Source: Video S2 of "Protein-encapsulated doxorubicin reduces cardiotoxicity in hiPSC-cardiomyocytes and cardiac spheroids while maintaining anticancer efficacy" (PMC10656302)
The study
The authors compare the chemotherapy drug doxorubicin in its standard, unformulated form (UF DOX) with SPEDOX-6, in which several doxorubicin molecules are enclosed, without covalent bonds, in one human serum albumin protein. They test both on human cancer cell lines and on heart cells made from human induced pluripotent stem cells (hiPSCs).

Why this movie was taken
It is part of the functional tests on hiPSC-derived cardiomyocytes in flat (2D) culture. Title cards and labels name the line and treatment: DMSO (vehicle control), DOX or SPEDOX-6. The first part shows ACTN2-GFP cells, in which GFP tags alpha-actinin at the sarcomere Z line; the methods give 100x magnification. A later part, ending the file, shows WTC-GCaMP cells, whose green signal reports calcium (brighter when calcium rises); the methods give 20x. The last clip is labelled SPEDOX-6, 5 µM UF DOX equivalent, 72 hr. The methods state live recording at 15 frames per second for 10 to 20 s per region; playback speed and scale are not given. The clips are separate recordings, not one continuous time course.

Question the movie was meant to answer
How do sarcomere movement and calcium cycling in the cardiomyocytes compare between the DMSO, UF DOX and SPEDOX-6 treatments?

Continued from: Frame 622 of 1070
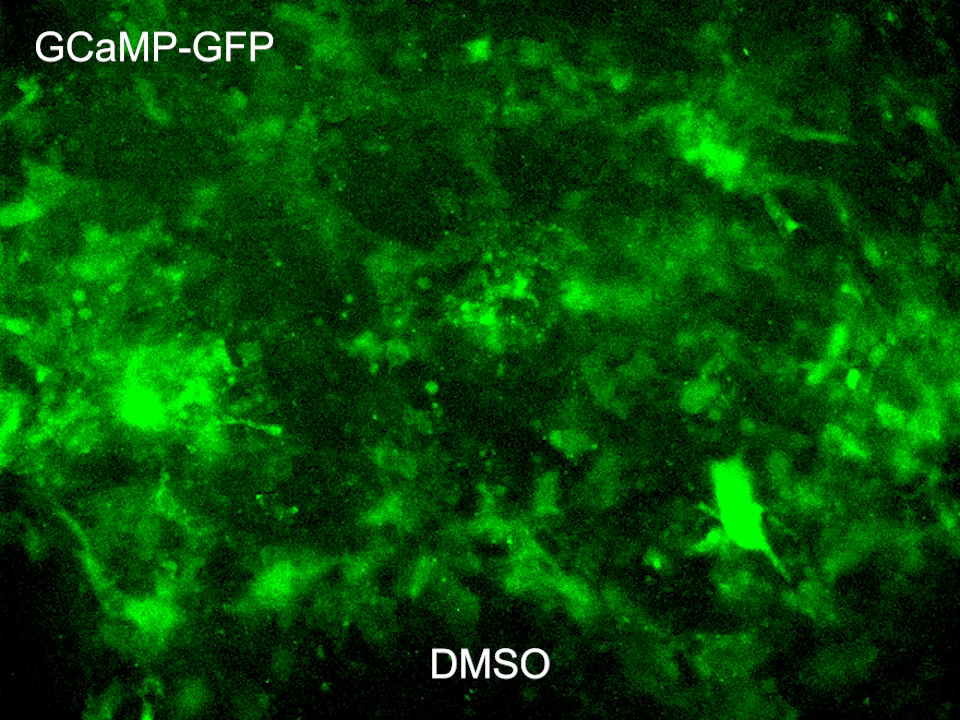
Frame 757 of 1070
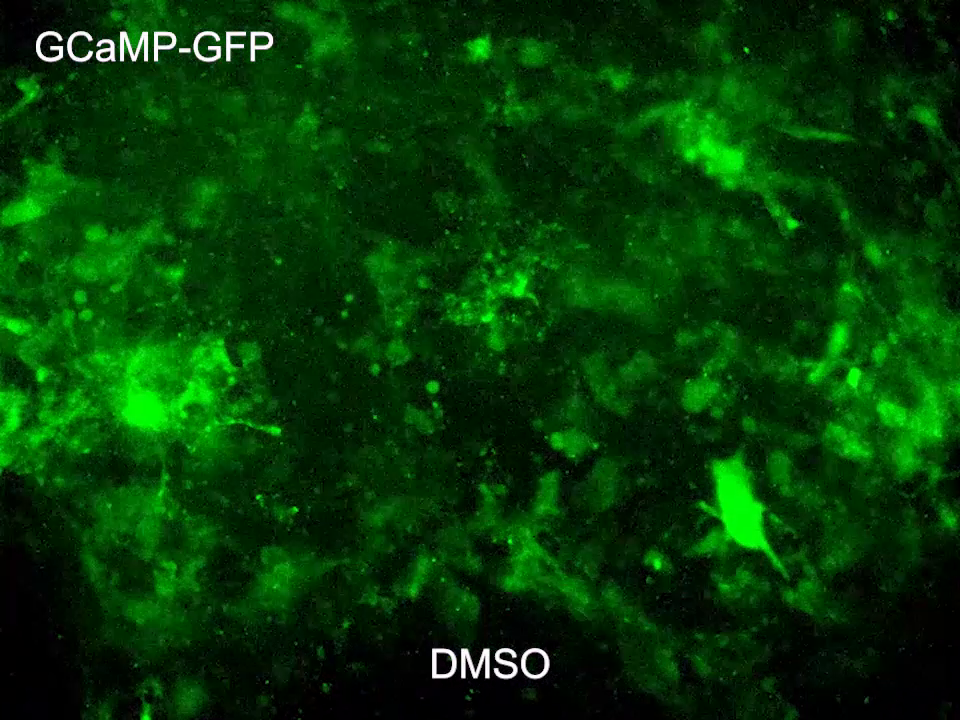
The vehicle-treated cardiomyocytes fire repeatedly as one coupled sheet. When the clip opens GCaMP is already falling from a transient. Three more follow, beginning near frames 645, 689 and 731, so the beat interval is about 43 frames and nearly constant. The sheet-wide signal climbs to its peak in roughly 8 to 10 frames, falls to half about 10 frames later and returns close to the same low level between beats. A rise led by sarcoplasmic reticulum release and a return through SERCA and the sodium-calcium exchanger would give this shape, and the recovered baseline argues against lasting calcium overload.

Each beat crosses the sheet in the same order. The cells near the upper edge and upper right brighten first, the band beside the central punctate cluster next, and the cells toward the lower-left edge last, with most of the field recruited within about 8 frames. The three activation patterns are almost identical, which fits a travelling wave through gap junctions from one dominant pacemaker toward or beyond the upper right. The lower-left cells are therefore late, not silent or separately paced.

The angular cell and the bright left-hand cluster expand and shrink in time with the sheet, so they cycle calcium on top of a high resting signal. Saturated cores hide part of their swing.

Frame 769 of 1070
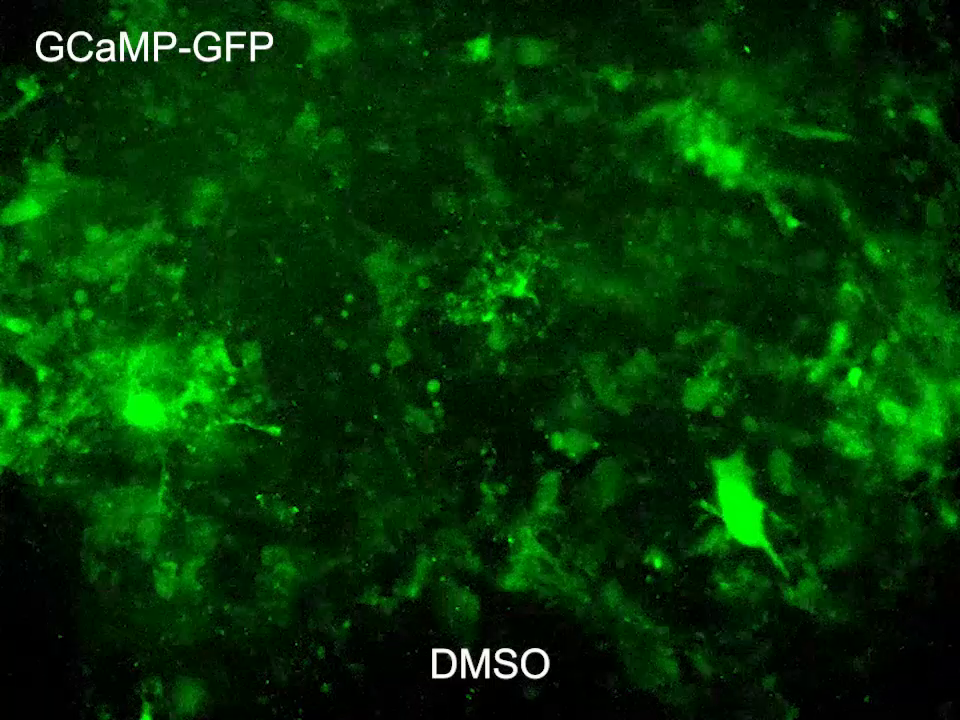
The vehicle-treated cardiomyocytes clear the last of the preceding transient and settle into diastole; no new release appears. GCaMP fades most along the lower-left part of the sheet and the band beside the central punctate cluster, while the upper cells change little. Most of the loss comes in the first half and the fade then slows, as expected when SERCA and the sodium-calcium exchanger have less cytosolic calcium left to remove. GCaMP also releases calcium slowly, so the dimming may lag behind the true calcium fall.

The pattern follows the order of firing. The lower-left cells fired last in each earlier beat, so they have the most signal still to lose, whereas the upper cells fired first and have already recovered. Such uneven loss fits calcium decay better than bleaching, which should dim every cell in proportion.

The angular cell and the core of the left-hand cluster stay brighter than their neighbours even now. Since both swelled and shrank with the earlier beats, this is a high resting signal, from thickness, abundant reporter or raised resting calcium, and not a failure to cycle.

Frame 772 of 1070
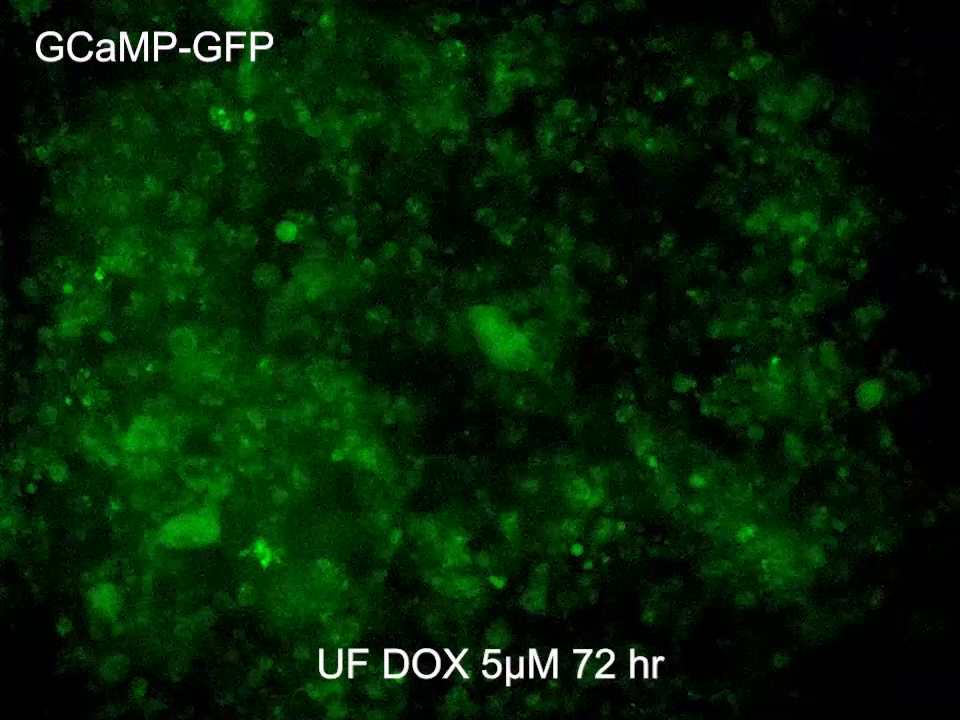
After 72 hours in 5 µM unformulated doxorubicin, this separate GCaMP culture looks like damaged heart tissue: many cells appear as small, rounded bodies, and few keep the tapering processes seen in the vehicle field. Rounding fits cells that have lost adhesion and cytoskeletal tension, and some bodies may be dying cells or their fragments. Dark gaps between patches suggest cell loss, which would leave fewer gap-junction paths for an action potential to spread, though uneven plating could also leave gaps.

GCaMP is dim and fairly even across the patches, with only a few larger oval cells moderately brighter and none as bright as the vehicle's angular cell. At this moment, that argues against widespread, strong calcium overload. However, doxorubicin also blocks transcription in other work, so cells may simply make less reporter, and exposure could differ. Dimness could equally be diastole; only a later rise and fall would show whether these cells still cycle calcium.

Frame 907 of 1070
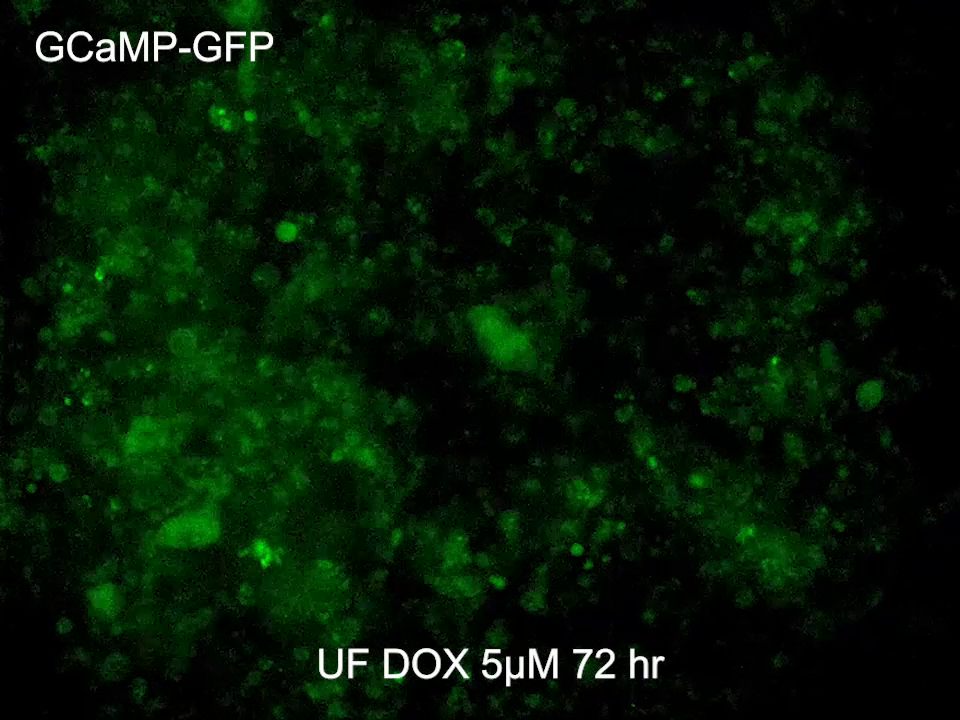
After 72 hours in unformulated doxorubicin, this culture has lost its shared calcium beat, but scattered cells still fire alone. No rise and fall spreads through the sheet. The overall GCaMP signal instead declines steadily to about seven-tenths of its starting level, in separate patches and rounded bodies alike, so bleaching probably explains it better than calcium clearance.

Against that fade, around ten cells or small groups brighten and dim at their own times. An elongated cell at the inner edge of the large left-hand patch rises abruptly near frame 797 and takes about 50 frames to recover. Others, in both the left-hand and right-hand patches, give shorter transients of roughly 10 to 20 frames, for example near 817, 847, 863 and 870. Several repeat, and one site in the left-hand patch fires about every 45 frames, close to the vehicle's pace. A sharp rise and slower fall in one cell, with steady neighbours, fits local calcium release and clearance and cannot be bleaching or a shared focus shift.

Some cells therefore keep release and uptake machinery, while coupling between them appears lost, perhaps because cell death has removed gap-junction partners. The many silent cells could be inexcitable, unable to release calcium, or dead. No accompanying contraction is evident.

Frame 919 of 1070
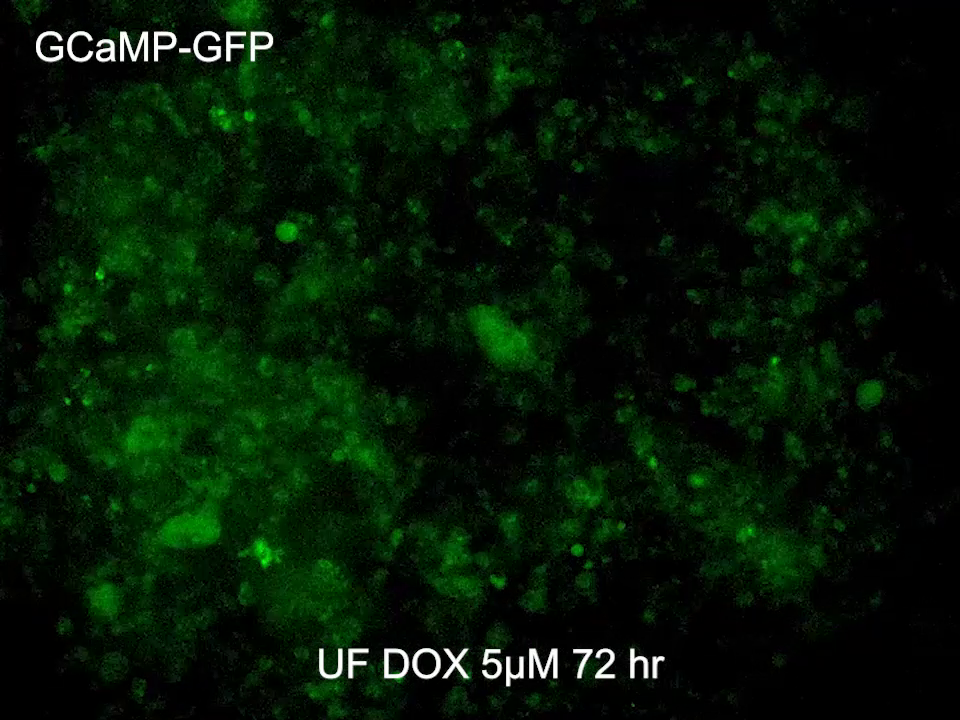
One thin, spindle-shaped cell in the doxorubicin-treated culture releases calcium while its neighbours stay silent. The cell, beside the small bright cluster at the top of the left-hand patch, cannot be made out at first. Its GCaMP signal then rises abruptly along its length near frame 915 and remains visible to the end, perhaps just starting to fade. The same cell brightened in the same way near frame 847 and recovered, so this is a repeated transient about 68 frames later. Recurrence, with nearby bodies keeping their sharpness and brightness, makes a focus shift unlikely and fits calcium entry or store release followed by clearance.

A rounded body in the lower part of the culture also brightens at about this time, as it did near 843, but it is far away and the cells between them stay dim, so the coincidence need not mean coupling. The spindle's signal does not visibly spread; it may lack working gap-junction partners, or its neighbours may be inexcitable or dead. The cell does not visibly shorten, and its slender shape could also belong to a fibroblast-like cell, so this need not be a heartbeat.

Most other bodies and patches hold their signal, with no sheet-wide transient.

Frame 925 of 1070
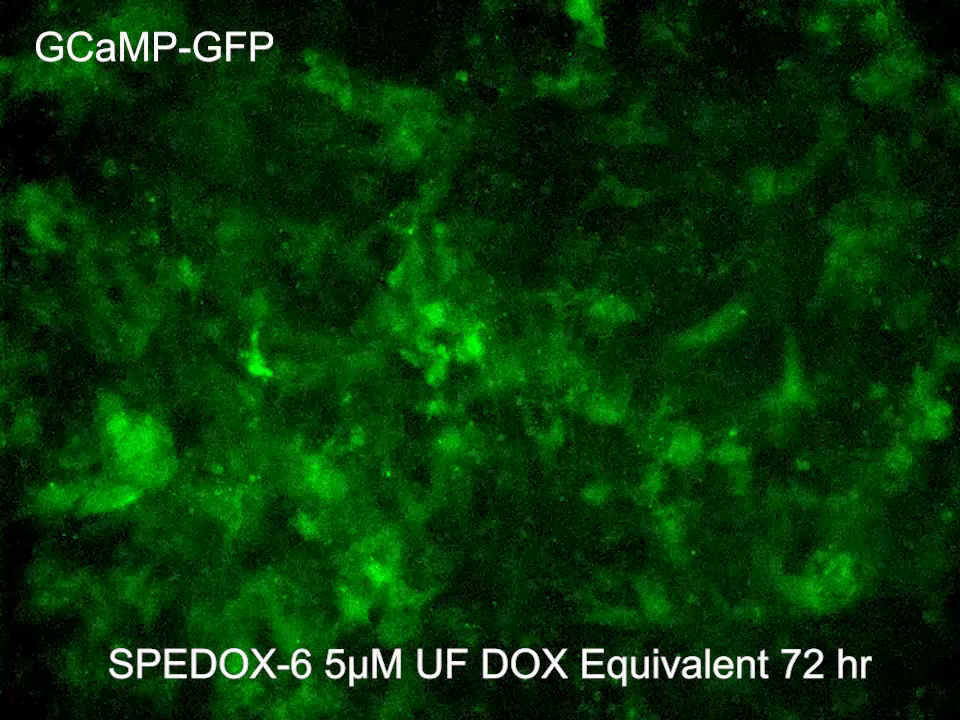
After 72 hours in SPEDOX-6, these cardiomyocytes form a more continuous sheet than the doxorubicin-treated ones and are probably clearing calcium at the end of a transient. When the clip opens, GCaMP gives a diffuse glow between and around the brighter cells. Over the next few frames that glow falls across much of the sheet, including separate regions, while the compact bright cells lose little. So fast and uneven a loss fits shared calcium removal by SERCA and the sodium-calcium exchanger better than bleaching, and contrasts with the slow fade under unformulated doxorubicin. No rise has been seen, however, so cycling is not yet proven.

Many cells keep spread or tapering shapes, and few are rounded, suggesting that adhesion and more cell contacts survive, which could let excitation spread. The steadily bright cells may be thick, rich in reporter or calcium-loaded. Differences in plating or exposure could contribute to the contrast between cultures.

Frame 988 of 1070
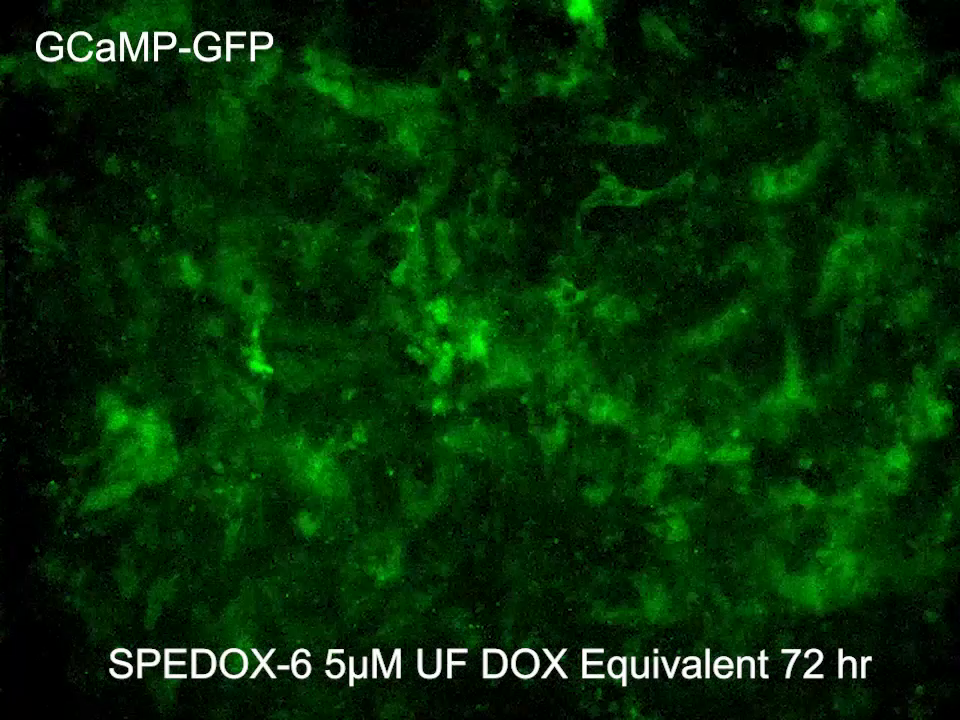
The SPEDOX-6-treated cardiomyocytes complete a calcium transient, rest in diastole, then fire again, so the cycling I could not prove in the last note is now visible. GCaMP falls most steeply early, as expected for clearance by SERCA and the sodium-calcium exchanger, and stays low through mid-interval. It then jumps across the centre, the top and the right-hand side of the sheet between neighbouring sampled moments. A rise much faster than the fall fits calcium-triggered release from the sarcoplasmic reticulum, and bleaching cannot explain the recovery.

The lower-left cells barely brighten in this new rise, yet were among the brightest when the clip opened. Excitation may therefore reach them last through gap junctions, although slower clearance or weaker release there could also contribute.

So many cells rising almost together suggests working electrical coupling, unlike the isolated signals under unformulated doxorubicin. The compact cells that stay bright through diastole still have an unresolved calcium state.

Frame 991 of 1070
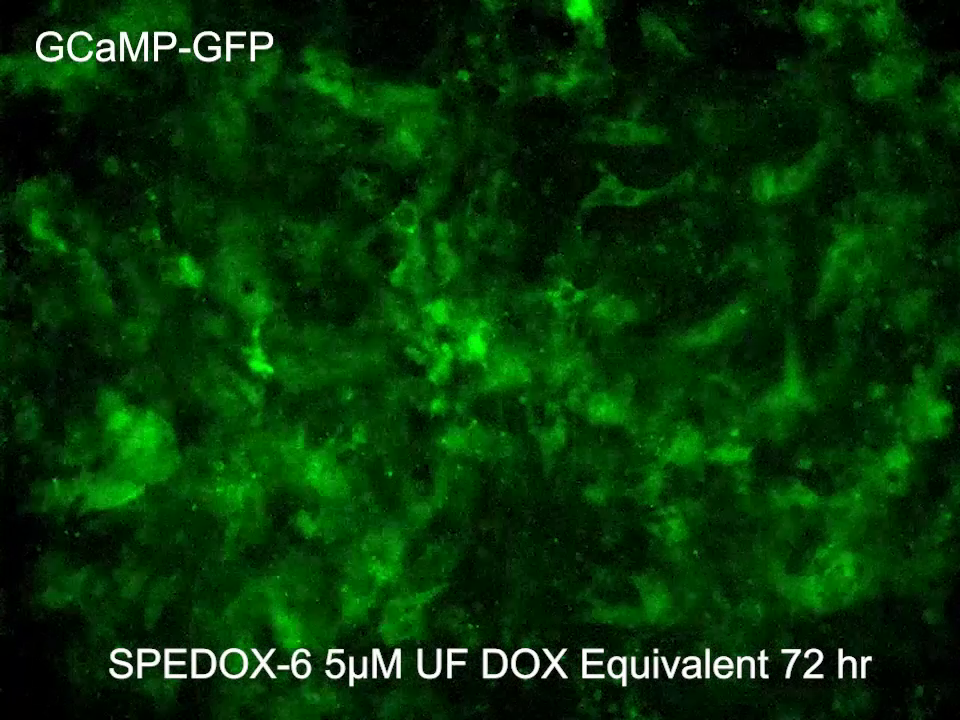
The calcium transient now reaches the lower-left part of the SPEDOX-6-treated sheet, so these cells fire after the centre and right-hand side rather than failing to respond. GCaMP brightens in the fan-shaped group and the elongated cell below it, in the previously dim cells toward the lower edge, and in a small group at the left margin. Across the centre and right, the signal mostly holds near the level it had already reached, so this is a regional delay rather than a further rise shared by the whole sheet.

That order fits an action potential travelling cell to cell through gap junctions, with each cell then releasing its own store of calcium. It explains why these cells were still bright when the clip opened, and makes weaker release, which I suggested last time, less likely. Slower release or a separate local pacemaker could still produce the lag. The cells shift too little to confirm a contraction.

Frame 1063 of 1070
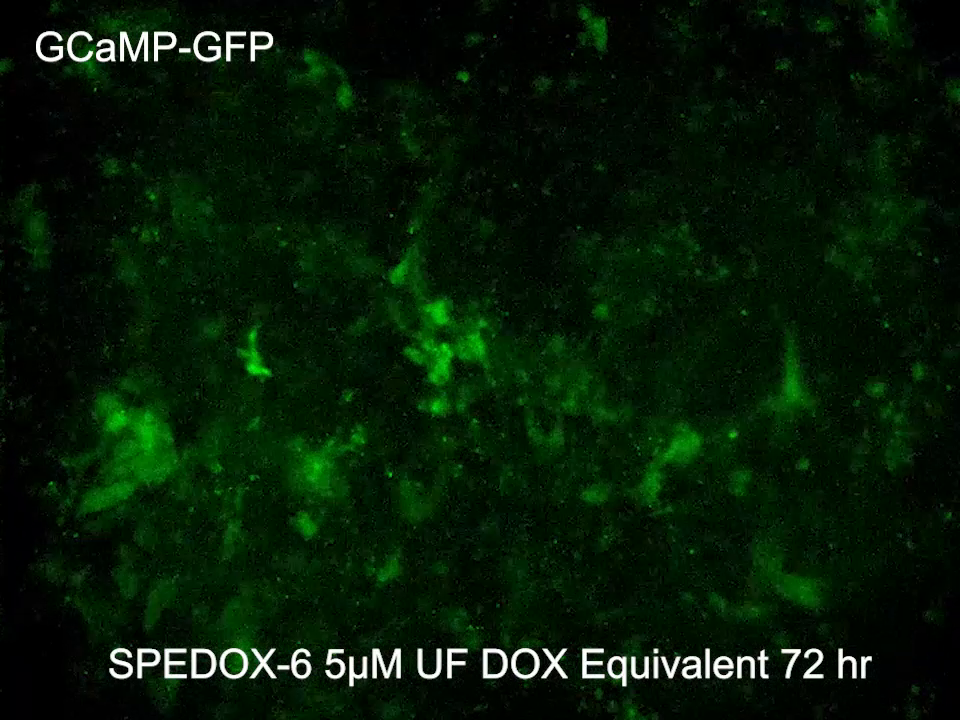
The SPEDOX-6-treated cardiomyocytes clear the calcium from this transient and stay in diastole, with no new beat up to this point. GCaMP falls first in the upper-right cells, while a cell group near the lower edge below the centre is still brightening. That group then fades too, and most of the sheet is dim by about a third of the interval. Late rise followed by late recovery supports a travelling excitation wave. The steep fall and then steady low level fit SERCA and the sodium-calcium exchanger restoring resting calcium, and argue against sheet-wide overload.

One bright member of the central cluster loses much of its signal, so at least some compact cells do cycle. The fan-shaped group keeps a high resting signal, so its brightness when the clip opened was weaker evidence for late firing than I suggested.

Coordinated cycling therefore survives here, unlike the isolated signals under unformulated doxorubicin, but one field per treatment cannot establish how much protection albumin gives.

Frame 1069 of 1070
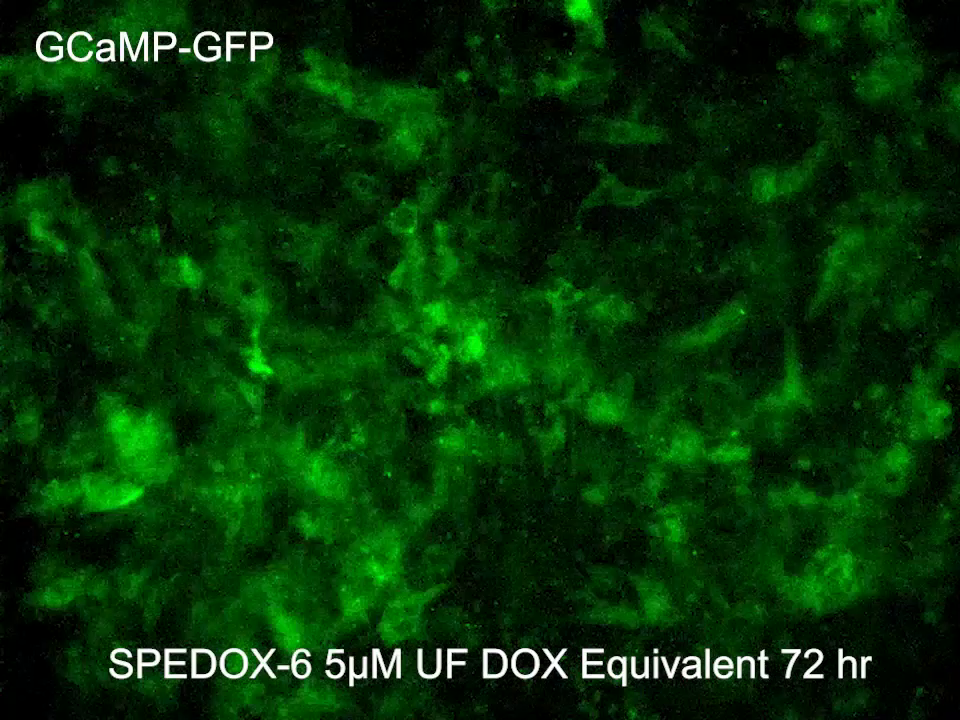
The SPEDOX-6-treated cardiomyocytes fire again, and excitation crosses the sheet in a repeatable order. GCaMP rises first in the upper-right cells and along the right side, while the centre and left are still nearly at rest. The centre and much of the left and lower sheet have brightened a few frames later. The fan-shaped group strengthens last, and the elongated cell below it flares abruptly between neighbouring frames. These cells also lagged in the previous beat, so a wave through gap junctions from a pacemaker toward or beyond the upper right now looks likelier than a separate local pacemaker, although slow local release could add to the delay.

The fan-shaped group therefore cycles on top of its high resting signal, and one member of the central cluster brightens too. The small angular cell left of centre changes little, so it may be a non-myocyte, damaged or saturated.

The clip ends before recovery. The two full-sheet rises show repeated, coordinated calcium release after SPEDOX-6, but one interval between them cannot establish rhythm or regularity.

